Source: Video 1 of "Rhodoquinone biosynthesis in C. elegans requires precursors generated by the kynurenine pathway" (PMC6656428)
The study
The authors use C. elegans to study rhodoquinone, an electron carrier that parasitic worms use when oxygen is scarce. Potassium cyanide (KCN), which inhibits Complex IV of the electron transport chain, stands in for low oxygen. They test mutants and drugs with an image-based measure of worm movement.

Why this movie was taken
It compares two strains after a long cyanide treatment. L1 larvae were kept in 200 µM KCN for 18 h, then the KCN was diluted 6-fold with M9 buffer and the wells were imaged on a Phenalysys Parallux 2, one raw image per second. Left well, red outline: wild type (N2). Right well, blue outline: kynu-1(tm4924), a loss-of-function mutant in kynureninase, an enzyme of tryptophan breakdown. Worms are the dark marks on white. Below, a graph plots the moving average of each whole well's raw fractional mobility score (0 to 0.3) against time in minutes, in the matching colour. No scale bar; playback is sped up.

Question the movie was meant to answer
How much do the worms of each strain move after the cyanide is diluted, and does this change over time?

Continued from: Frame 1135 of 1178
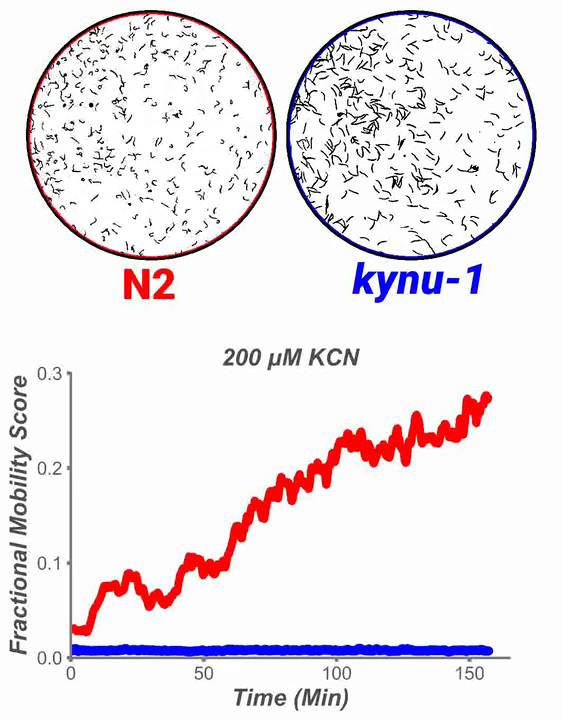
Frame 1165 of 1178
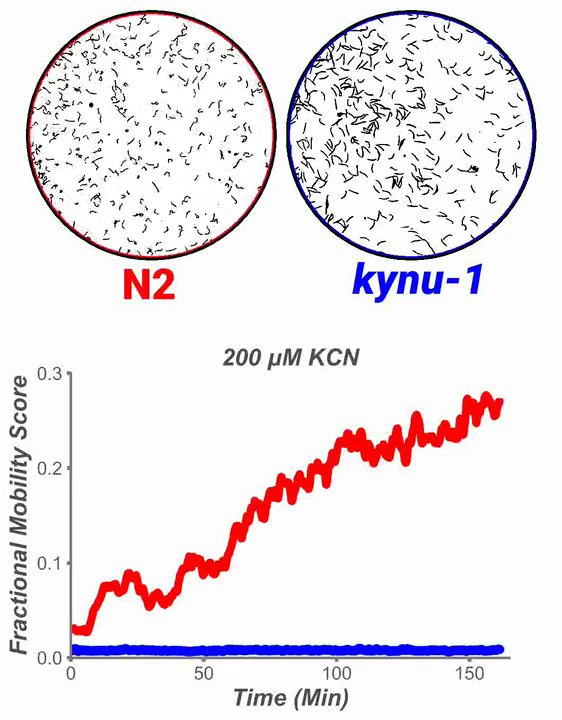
N2 larvae are holding their newly raised activity, so the late gain now looks less like a chance run of overlapping swimming bouts. Mobility slips from about 0.275 to 0.255 by 159 to 160 minutes, then returns to about 0.27 by 161. This trough lies slightly above the previous one near 0.25, and for 12 minutes the score has stayed above its usual level before 148. Larvae throughout the well keep changing place and forming hooks and S-bends, so their nerves and muscles are sustaining the work.

The quick dip comes mostly from one quarter of the well, so it probably reflects local pauses and renewed swimming, while the higher level fits slow improvement in ATP supply or ion balance. No new peak appears, so whether recovery is still progressing or is settling here remains open.

The kynu-1 larvae keep their positions and postures near 0.01. Lasting injury during the cyanide treatment is the likeliest reading, probably from lacking rhodoquinone, but immobility alone cannot establish death or that cause.

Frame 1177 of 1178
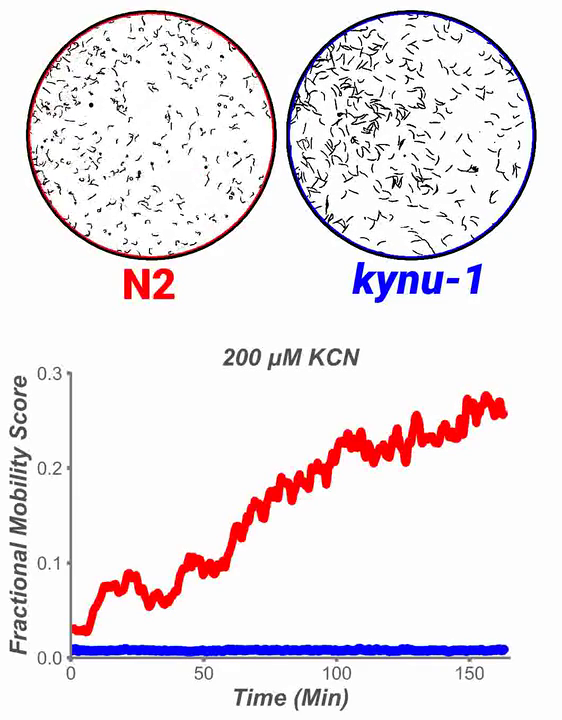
N2 larvae end the movie still swimming near their best level, with no new change in their recovery. Mobility slips from about 0.27 to 0.255 by 163 minutes, only back to the last trough, while larvae throughout the well keep changing place and switching between rods, hooks, S-bends and rings. That is roughly nine times their starting score, so enough muscle and neurons came through 18 h in cyanide to rebuild sustained movement. Whether they have finished recovering is unresolved.

The kynu-1 larvae hold nearly the same positions and postures near 0.01, apart from a slight passive drift. The contrast fits rhodoquinone keeping some ATP production going during the block. Loss of kynureninase also alters other tryptophan products, and no untreated kynu-1 larvae are shown, but in other work coq-2 mutants that lose rhodoquinone by a different route also fail to recover (PMC7434440), and in a closely similar 15 h assay larvae unable to make it are reported dead while wild type is immobile but alive (PMC11079024). Death is therefore the likeliest state here too, though this movie shows only stillness. Any leftover cyanide would at most add to that earlier injury.

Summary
L1 larvae swim by spending ATP in muscle and neurons. Cyanide blocks Complex IV; from other work, rhodoquinone can keep Complex I pumping by passing electrons to fumarate through reversed Complex II. After 18 h in KCN and a six-fold dilution, N2 larvae moved little at first (score about 0.03 for 6 minutes). They rose to about 0.09 by 22 minutes, sagged to 0.055 at 29 to 35, then climbed to 0.175 by 75 and 0.23 by 104. Activity swung between about 0.205 and 0.255 until 148 minutes while edging up, peaked near 0.275 at 156 and ended near 0.255 at 163. More N2 larvae joined in: those changing place between images 17 seconds apart rose from about 7% to 52%, and straight bodies gave way to hooks and S-shapes. The kynu-1 larvae kept almost the same straight or gently bowed postures and positions, drifting slightly, near 0.01. Easing of Complex IV inhibition and restored ATP and ion gradients probably drove N2's recovery, while kynu-1 larvae were probably fatally injured for lack of rhodoquinone.

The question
N2 larvae recover substantial movement, from about 0.03 to 0.255–0.275, gradually and unevenly over 163 minutes. The kynu-1 larvae show no measurable recovery. For these two wells, the movie answers the question clearly: compare worm postures and positions in frames 1, 547, 895, 1069 and 1177, and the full graph in 1177. The whole-well score alone cannot separate more larvae moving from each moving more, but the images show both, with the larger share from more larvae moving. It shows one well per strain and no untreated larvae, so it cannot say how close N2 is to normal swimming or how repeatable the result is. The movie does not show whether kynu-1 larvae are dead, or that missing rhodoquinone is the cause; other work reports both for this type of assay (PMC11079024, PMC7434440).

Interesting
1. N2 recovery comes in stages, with a sag around 22–36 minutes seen in all four quarters of the well, as moving larvae fall from about 16% to 12%. Early swimming may outrun ATP supply, or larvae may pause after a shared cue. The sag is clear in this well; the cause is a guess. Test: track single larvae with an ATP sensor in replicate wells.

2. N2 already scores above kynu-1 when the trace begins (0.03 versus 0.01), and the images agree: about 7% of N2 larvae change place between images 17 seconds apart in the first six minutes, against almost none in kynu-1 beyond brief settling. From other work, wild-type larvae become immobile in 200 µM KCN (PMC8659336), so these probably restarted almost at once. High confidence in the difference, moderate in its cause. Test: image before and during dilution, with matched numbers and killed larvae.

3. N2 activity later swings over minutes while rising overall, but the quarters of the well do not rise and fall together; most dips and surges are local. Larvae therefore probably alternate swimming and rest independently, and a few hundred of them are too few to average this out. Moderate confidence: a weak shared rhythm, below about a tenth of the score, could be missed. Test: compare single-worm tracks at low and high density, with and without a controlled vibration.

